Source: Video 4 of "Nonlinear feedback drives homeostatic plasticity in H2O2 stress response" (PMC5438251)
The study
The authors grow budding yeast (Saccharomyces cerevisiae) in microfluidic trapping cavities, control the H2O2 concentration in the flowing medium over time, and follow the growth, division and stress response of single cells.

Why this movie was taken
It follows individual cells of one microcolony through a sudden step of H2O2. Cells grow in synthetic complete medium with 2% dextrose; at t = 300 min the medium is switched to one containing 0.5 mM H2O2, continuously replenished. The exact strain is not stated for this movie. Single panel, phase contrast; no fluorescence channel is mentioned. Coloured lines are cell outlines from image segmentation, not a fluorescent marker: blue, yellow (looks orange) and red mark three groups to which the authors assigned cells by their growth and division behaviour. Images were taken every 3 min; the printed clock runs from 0 to 972 min. White scale bar 5 µm. Many file frames are repeats (about 326 distinct of 974).

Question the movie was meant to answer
How does each cell of the colony grow, bud and look before and after the switch to H2O2?

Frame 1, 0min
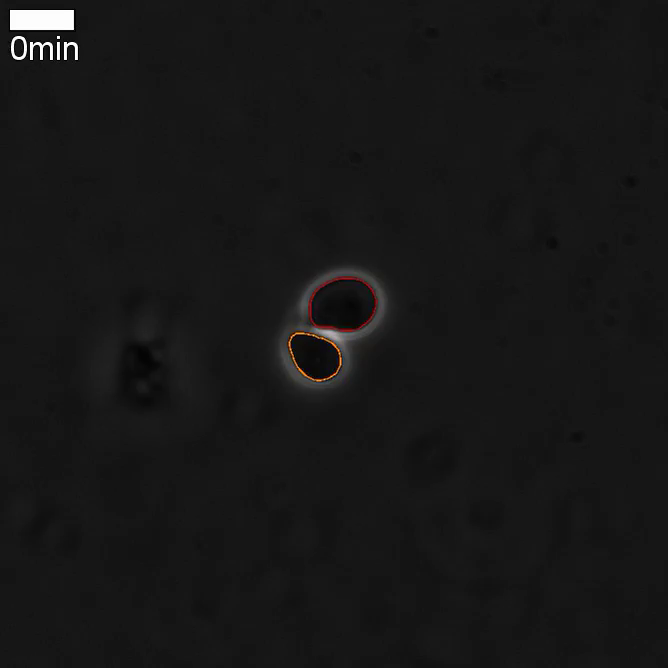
The founders of this microcolony are two budding yeast cells in unstressed, glucose-rich medium, 300 min before any peroxide arrives. They are probably a mother and her recent daughter: they lie pressed together, one about 5 µm long and the other nearer 4 µm and tapered, although a bright phase seam already separates them and no division has been seen. Neither carries a visible bud, so both may be in G1, when a yeast cell grows to a critical size before committing to a cycle; a very small bud could be missed. Their bodies are evenly phase-dark with smooth edges, as expected of intact, dense cytoplasm.

In such medium, yeast typically bud every 90 min or so, and the daughter is born smaller and needs longer before its first bud. H2O2 enters cells readily and oxidises protein thiols and other targets. Yeast counter it with peroxiredoxins such as Tsa1, catalases and NADPH-fuelled thioredoxin, and oxidation of the transcription factor Yap1 raises many of these defences. Because that induction takes time, a sudden 0.5 mM step tests whether each cell can restore its internal balance before damage stops growth. The two founders carry different group labels, but these reflect the authors' analysis of behaviour, not a difference visible now.

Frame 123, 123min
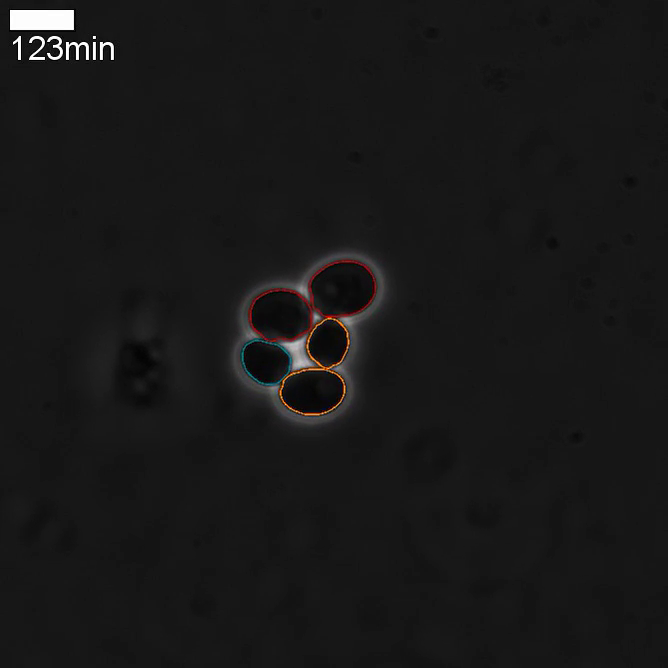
The colony is cycling normally in unstressed medium, and cell number rises from two to five bodies by budding. The large founder shows a bud as a small protrusion by 3 min, about 2.4 µm wide by 21 min, so it was at, or just past, commitment to a cycle when the movie began. That bud is now nearly 5 µm long, while the founder has barely enlarged, as expected when actin-guided secretion sends new membrane and wall material into the bud.

The smaller founder first grows from about 4 to 5 µm without a visible bud, fitting a newborn daughter held in G1 until large enough. From about 60 min it draws one end into a point, and a bud is distinct there by 66–69 min. A second new bud appears around 84 min at the corner between the large founder and its daughter, probably the founder's, which would give her about 80 min between buds. Both have grown quickly to nearly 4 µm. The outer bud shares a neck with the smaller founder, but the crowded central contacts leave the other's parentage uncertain. Phase contrast does not show when cytokinesis occurred, so the newest bodies may still be attached buds.

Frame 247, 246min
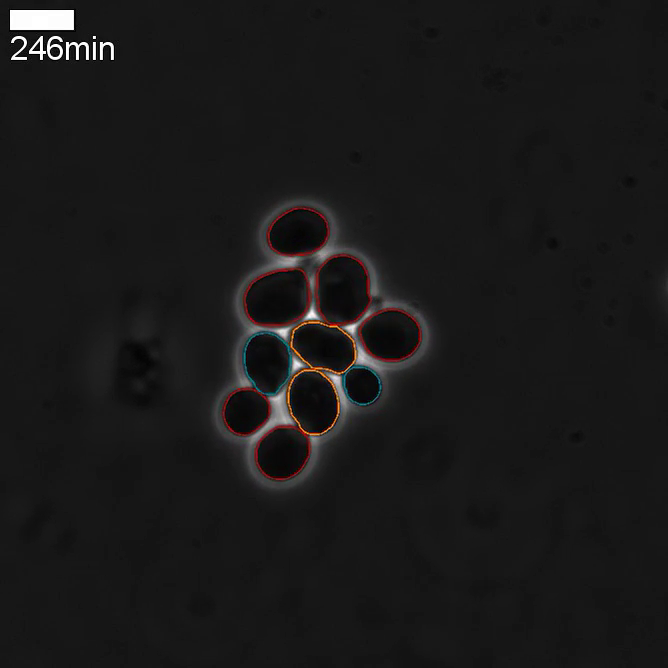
The colony stays in unstressed, asynchronous growth, and each of the five bodies appears to have produced a bud, giving ten outlined bodies. The large founder's first daughter buds first, at about 147 min, roughly 145 min after her own emergence. The large founder follows at about 160 min, some 75 min after her last bud, and the smaller founder at about 172 min, some 105 min after its last. The two youngest bodies first enlarge from about 4 to 5 µm, and their buds appear only at about 195 and 201–205 min. A lag of roughly 120–145 min before a first bud, against about 75–105 min between repeat buds, fits a longer daughter G1: daughters are born small and must grow, and daughter-specific Ace2 and Ash1 also make them read a given size as smaller (PMC2756959). Dilution of the inhibitor Whi5 by growth is one contested model of that size control. Parentage at the crowded contacts is inferred.

The earliest new buds are now almost 5 µm long, while the youngest is about 3 µm. Tiny dark bodies beside the two upper mothers, first visible around 243–245 min, are probably their next buds, about 85–100 min after the last. Bud growth also pushes neighbours apart and turns them. If this continues, peroxide will reach cells at different cycle stages.

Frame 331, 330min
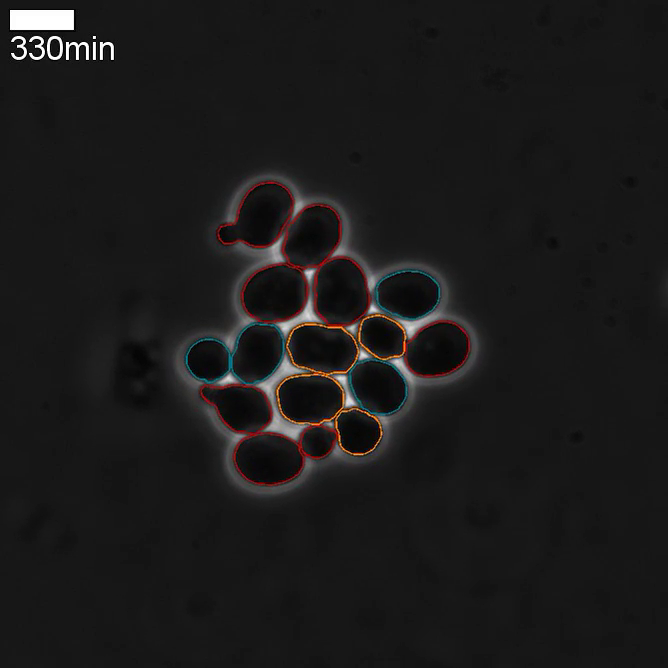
Peroxide reaches a colony that is still dividing asynchronously, and within half an hour growth appears to slow without cells breaking open. Before the switch, the two tiny bodies noted at 246 min enlarge rapidly, confirming that they were buds. Three more become visible by 288 min, two beside central cells and one on the far-left cell, whose bud widens from about 1.5 to 2.5 µm by 303 min. That bud gains only about 1 µm over the next 27 min, mostly before 315 min, while the larger cells scarcely change.

Commitment to the cycle is not erased at once: buds emerge on the topmost and lower-left cells around or after the switch, and a third near the bottom reaches about 2.7 µm. The topmost bud, however, stays near 1.5 µm, suggesting that its expansion has nearly stalled. Thiol oxidation, diversion of metabolism toward NADPH and reduced growth signalling could all contribute, while Yap1-driven defences are probably still building. Cells remain phase-dark, and their eventual fates are not yet distinguishable.

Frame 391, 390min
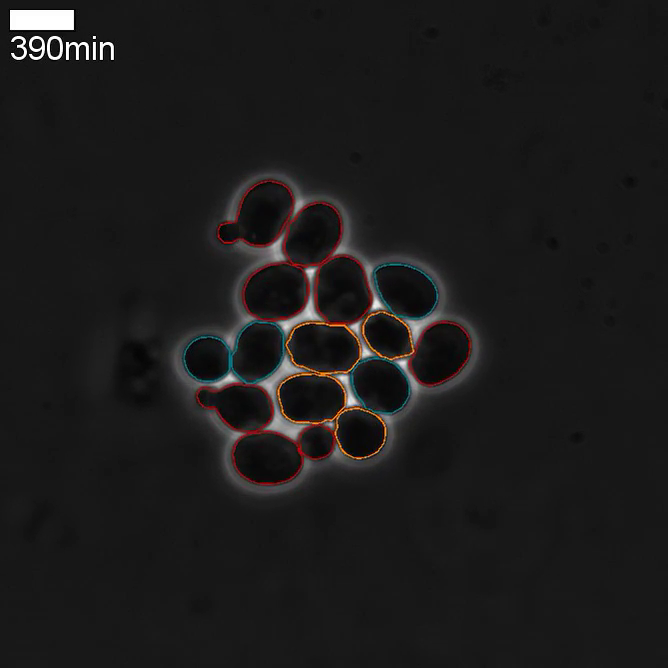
Most of the cells have now stopped growing under sustained peroxide, but a few of the youngest have only slowed. No new bud becomes visible in this hour, whereas the unstressed older cells rebudded every 75–105 min. The topmost bud remains near 1.5 µm and the one near the bottom near 2.7 µm, so the stall suspected earlier is real. The lower-left taper rounds into a distinct small bud. The upper-right cell enlarges slightly until about 360 min, then stalls.

Three bodies that emerged as buds only about 15–20 min before the switch keep expanding. The far-left bud widens from about 3.3 to 3.6 µm, the small body at the lower right from about 3.4 to 3.8 µm, and the one at the right centre by less. Late in the hour the first two still gain roughly 0.3% of their volume per minute, about half the unstressed colony's rate. Their mothers may be supplying material for bud growth already under way, although an earlier or stronger defence would also fit. This growth probably turns the neighbouring cells on the right side.

Arrest at such different bud sizes argues against one shared cell-cycle checkpoint and fits a general brake on biosynthesis and secretion. Every cell keeps its outline and dark interior, so growth has stopped without visible lysis. Faint lighter patches in several cells could be vacuoles, since similar ones were present before peroxide. Whether antioxidant defences will restore growth cannot yet be read.

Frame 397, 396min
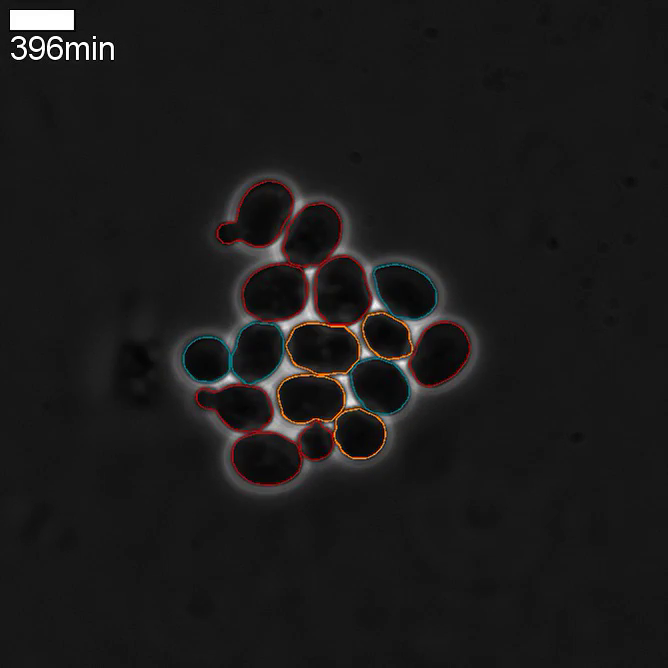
Most of the colony remains arrested 96 min after the peroxide step, with no visible bud emergence or lysis. The topmost bud is still about 1.5 µm wide and the lower-left bud is still small. The far-left and lower-right bodies, which have been growing slowly, change too little in this interval to measure. The pointed tip on the small body near the bottom is probably a change in the traced outline, not new polarised growth.

Six minutes is too short to exclude a slow recovery. An unstressed small bud could have widened by a few tenths of a micrometre in this time, so fast growth, at least, has not resumed. The cells hold their size and dark interiors, which fits intact membranes and retained cytoplasm but does not show whether the stalled ones are still metabolically active. They may be spending NADPH and protein synthesis on peroxide removal and repair, or may already be too damaged to restart; phase contrast cannot separate these states yet.

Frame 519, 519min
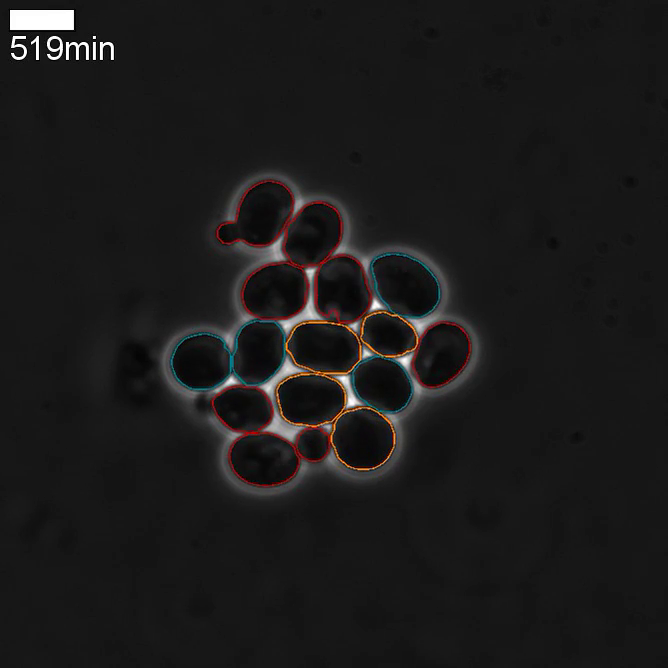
Part of the colony is now recovering under sustained peroxide, while the rest stays arrested. The far-left body, a tiny bud just before the switch, widens from about 3.6 to 4.5 µm. The rounded body at the lower right goes from about 3.8 to 4.7 µm, nearly doubling its volume if spherical. Neither restarts from a standstill: their slow growth, about 0.3–0.4% of volume per minute at first, rises gradually to roughly 0.6–0.7%, near the unstressed colony's rate. The upper-right cell does restart, enlarging again from about 390–415 min, roughly 1.5–2 h after the step. Such gradual acceleration fits a build-up of Yap1-driven defences until peroxide removal outpaces influx and biosynthesis can rise. No new buds appear.

In the authors' third group, no cell visibly grows: the topmost bud is still 1.5 µm, and the lower-left bud persists although its outline is lost. Several of these cells now develop brighter pale, vacuole-like patches than the recovering cells do, without lysis. Neighbours presumably share the same medium, so their divergence points to cell-to-cell differences in defence or damage. Being a small young bud does not guarantee recovery.

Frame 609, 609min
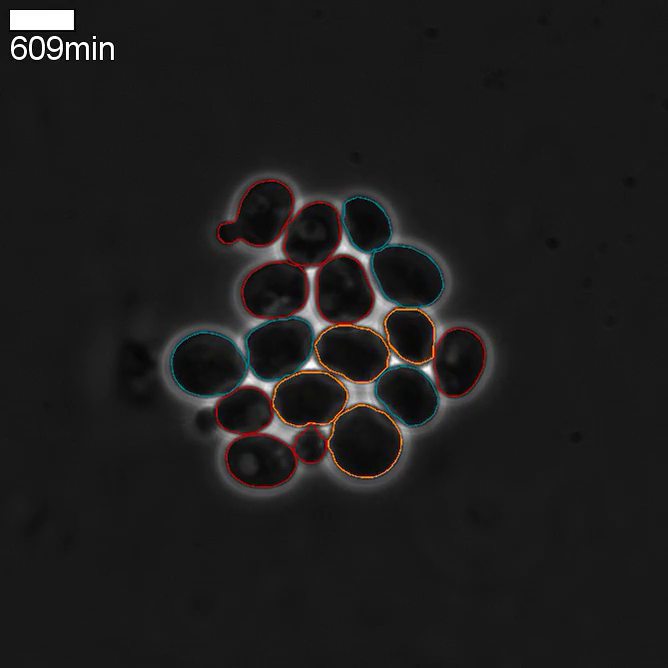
One recovered cell has now restarted its division cycle while still in peroxide. The upper-right cell puts out a bud, just detectable around 549 min and clear by 564 min, about 250–265 min after the step. It then grows from roughly 2 µm to over 4 µm long in 45 min, near the unstressed pace, so this cell has regained polarised secretion and biosynthesis, not merely survived. Its defences probably now keep internal peroxide low enough.

Growth does not automatically bring budding. The far-left cell swells from about 4.7 to 5.8 µm and the rounded lower-right cell from about 5 to 5.7 µm, neither with a visible bud. Their even enlargement suggests mass growth resumes before, or without, cycle progression, perhaps because repair or checkpoints delay it. This expansion probably pushes the neighbours rightward.

The third-group cells still do not grow, and their lighter patches become more distinct, fitting vacuolar or cytoplasmic change. None has visibly lysed.

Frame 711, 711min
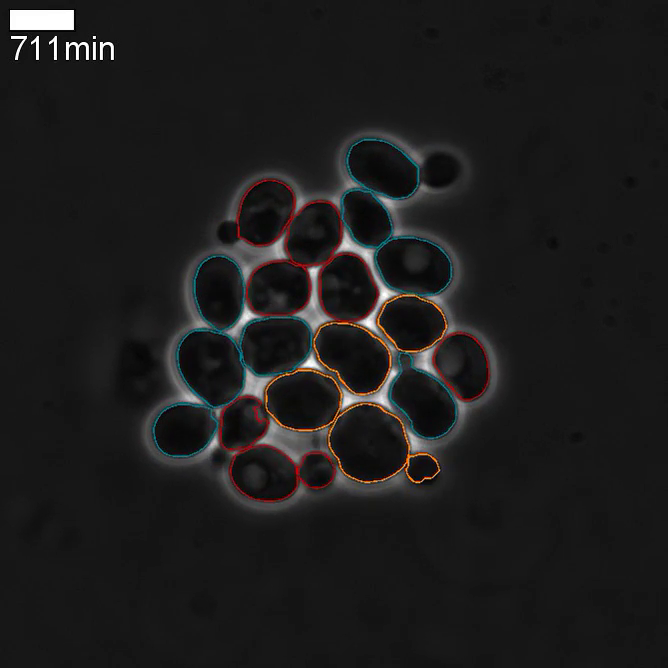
Cell-cycle progression is now resuming across more of the recovered cells, still in peroxide. The far-left cell, which had swollen without budding, starts a bud around 615–624 min, and a second bud emerges around 627–633 min at its junction with its inner neighbour, probably the neighbour's. Both reach 5–6 µm in length by 711 min. The upper-right cell buds again around 665 min, roughly 115 min after her first bud, while her daughter, now about 6 µm long, buds at nearly the same time. Adapted cells thus sustain repeated cycles, and the daughter born under stress is competent to divide, perhaps having inherited induced defences.

The swollen lower-right cell starts a bud around 696 min that is clear by 711 min, so its cycle was delayed, not blocked. The cell above it has a probable tiny bud.

The third-group cells remain intact but arrested. Their interiors grow steadily paler and patchier, and some now hold a large round body, probably an enlarged vacuole. Single smooth vacuoles also come and go in budding cells, so one patch alone does not identify an arrested cell; what stands out in this group is that the change is general and persists.

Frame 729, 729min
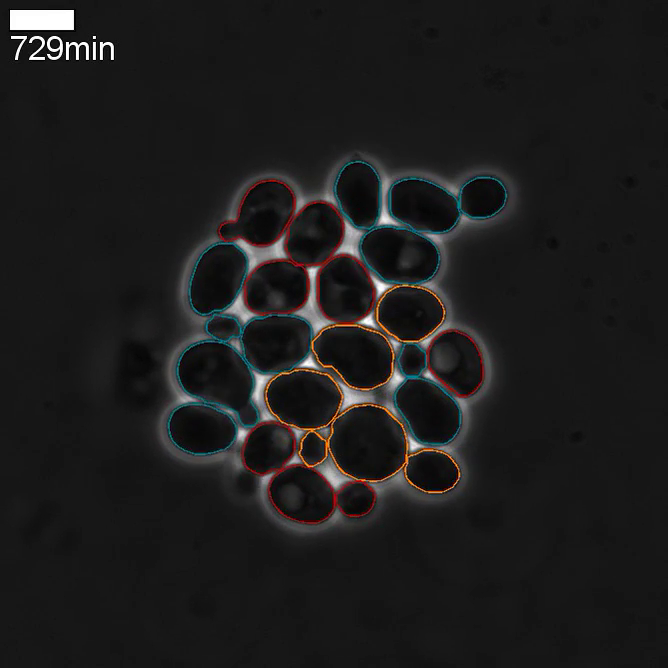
Cell cycles are now running in parallel across the recovered cells, in both recovering groups, despite continuing peroxide. The swollen cell's bud lengthens steadily from about 2.6 to 4.2 µm in 18 min while its mother barely enlarges, so new material again goes mainly to the bud. The tiny bud suspected on the cell above is confirmed, widening from about 1 to over 2 µm. The far-left cell starts another bud, and one appears at its inner neighbour's corner, probably that neighbour's. Both come roughly 95 min after their first post-stress buds, fitting a near-normal repeat cycle. A further small bud beside the swollen cell more likely belongs to the oval cell above it.

The upper-right daughter, carrying its own bud, abruptly slides down beside its mother between 723 and 729 min, suggesting that the two have already separated.

The third-group cells are only pushed aside: the lower ones shift passively, and the stalled bud remains near 1.5 µm. The fates are still diverging, without visible lysis.

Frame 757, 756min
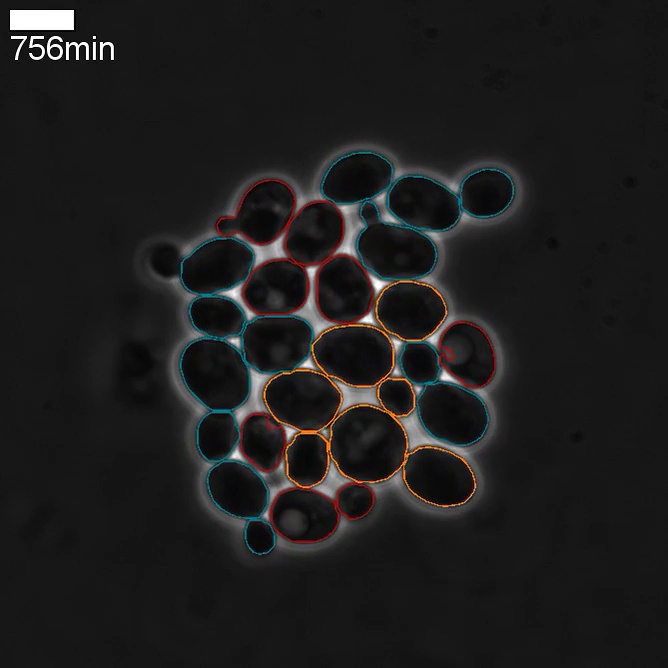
Adapted cells are now expanding the colony through repeated generations under peroxide. The far-left cell's bud reaches about 4 µm long, its inner neighbour's about 4.3 µm, and the swollen cell's bud lengthens from 4.2 to 5.7 µm. The bud beneath the oval cell now adjoins it directly, supporting its assigned mother.

More cells enter the budding phase: the upper-left cell, itself born under stress, shows a bud by about 741–747 min, and the upper-right mother probably begins another around 753 min, some 85–90 min after her last. Another bud, probably the central cell's, is a faint speck between it and the swollen cell by about 730–735 min and grows to about 3 µm wide. The lower-left daughter pivots away within 3 min, suggesting separation from her mother, and a dark body at her tip then grows as her bud. The stalled third-group bud that lay at that spot can no longer be told apart.

Third-group cells add no visible growth. One lower cell is narrowed between expanding neighbours, probably by compression; part of it is now pale, without visible lysis. Pale patches also strengthen for a time inside the actively budding swollen cell, so a patch alone does not prove arrest.

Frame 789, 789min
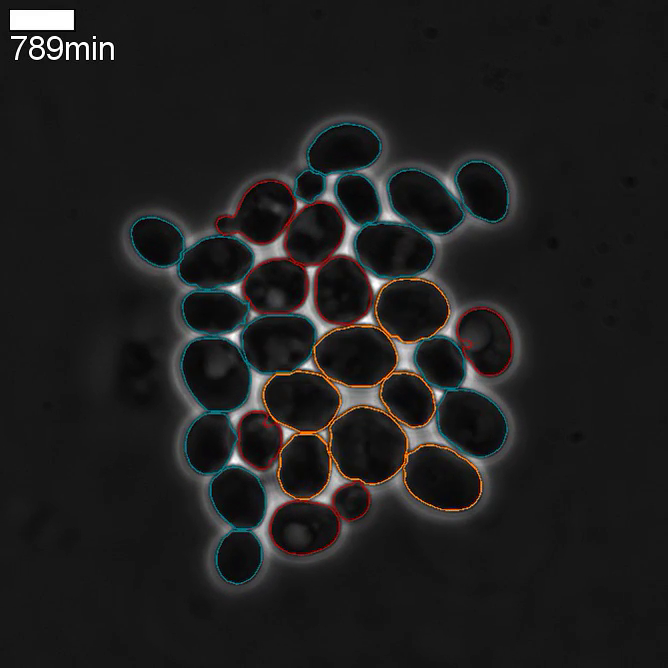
Growth under peroxide has become self-propagating: most of the buds in progress enlarge steadily, and another cell born under stress starts its own cycle. The bud suspected on the upper-right mother at 753 min is real, growing from just over 1 µm to about 4 µm long. The topmost cell, probably that mother's second post-stress daughter, moves outward as this bud expands, then starts a bud around 769–771 min that is over 2 µm wide by 789 min. If it is the bud seen at about 665 min, it took roughly 105 min from its own emergence to budding, less than the 120–145 min of unstressed newborns. Inherited antioxidant enzymes could explain why it shows no fresh arrest. Continued Yap1 activity is a weaker guess: in the authors' companion movie at 0.4 mM, nuclear Yap1 falls back to its pre-stress level within about 160 min.

Buds on the upper-left cell, lower-left daughter and central cell each gain about 1.5 µm, while the swollen cell's bud slows as it passes 6 µm in length. A round pale body, probably a vacuole, becomes prominent in the far-left cell's inner neighbour, then looks divided.

Third-group cells are still arrested and unlysed, and growing neighbours push the right and bottom ones outward.

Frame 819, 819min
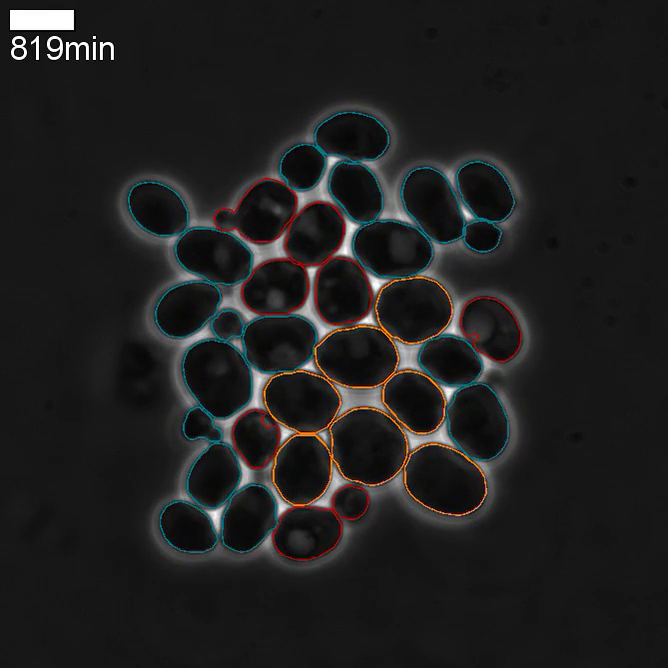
The recovered cells keep cycling at close to the unstressed pace in peroxide, about 500 min after the step. The far-left cell starts its third post-stress bud, a tiny corner protrusion around 798–804 min that is about 2 µm across by 819 min, roughly 75–80 min after its last. A bud also appears at its inner neighbour's corner around 813 min, again probably the neighbour's, while the older bud there swings outward. At the upper right, one of two cells born under stress buds around 798 min and the new bud nears 3 µm by 819 min; its parent is uncertain.

Other pairs seem to be completing division. The upper-right two pivot side by side between 792 and 804 min, and the lower-left two swing apart between 813 and 819 min, as expected once septum digestion loosens their connection.

In the second group, the buds of the oval and central cells widen by about 0.5 µm, but no new bud appears; these cells may be between budding events. Third-group cells remain arrested, unlysed and passively displaced.

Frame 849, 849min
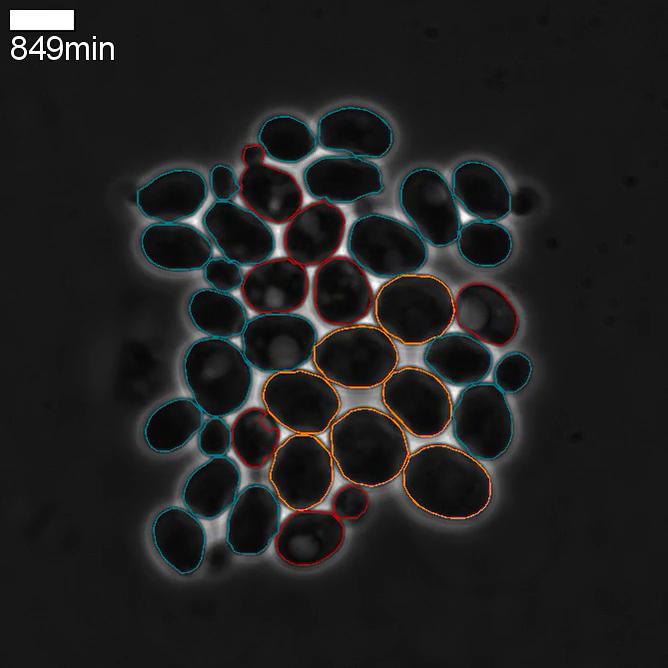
The two recovering groups are now behaving differently. The first group keeps starting buds on several sides of the colony. The left-side daughter pivots away from her growing neighbours and shows a bud by about 825–831 min. A bud between two cells on the right edge reaches nearly 3 µm, and small ones also appear at the upper left and lower left. The far-left cell's third bud lengthens from about 2 to over 4 µm, and its inner neighbour's bud does much the same. Fainter, out-of-focus bodies at the upper-right and lower-left margins are probably more buds.

The second group starts no new bud but has not stopped growing. Its three post-stress daughters enlarge by roughly 10–20% in outline area in half an hour, and the uppermost cell, not seen to bud since the switch, by almost 10%. The three mothers, the swollen, oval and central cells, hold their size and last budded about 115–150 min ago, so a simple pause between buds looks less likely. Residual damage may be lengthening the gap between growth and budding. If the pairs are still joined, growth may instead be going into buds that have not divided off; phase contrast cannot tell.

Dividing neighbours probably rotate the arrested upper cell between 828 and 831 min. Its roughly 1.5 µm bud swings with it, so they are still joined. Third-group cells show neither growth nor lysis.

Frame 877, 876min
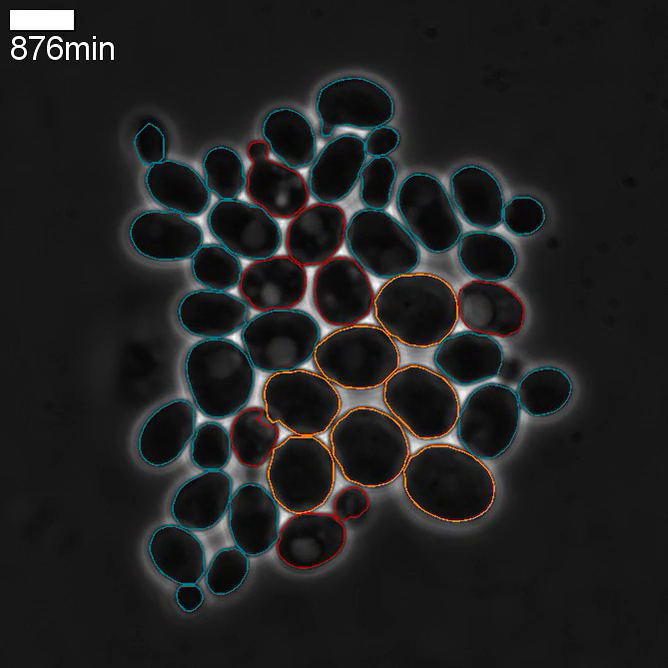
The first recovering group is still generating buds nearly 10 h into the peroxide step. The faint bodies at the upper-right and lower-left margins were indeed buds: as they come into focus, they measure just over 3 µm. Near the top, one bud becomes distinct by 852 min and lengthens from roughly 2 to over 4 µm, probably from the cell beneath it. Another emerges from the upper cell's tip around 855 min and reaches 2.5 µm, while that cell swings upright, probably pushed by its crowded neighbours. A further bud appears at the lower left by 861 min and is 2 µm wide by 876 min. Such rates imply that secretion and wall synthesis are working at near-unstressed capacity.

Second-group cells show no clear bud, yet part of the group still builds mass: the three post-stress daughters and the uppermost cell gain about 7–16% in outline area, while the three mothers barely change. Growth and budding thus remain uncoupled here. A notch on one cell's edge may be only outline error. Third-group buds remain at their arrested sizes, without lysis.

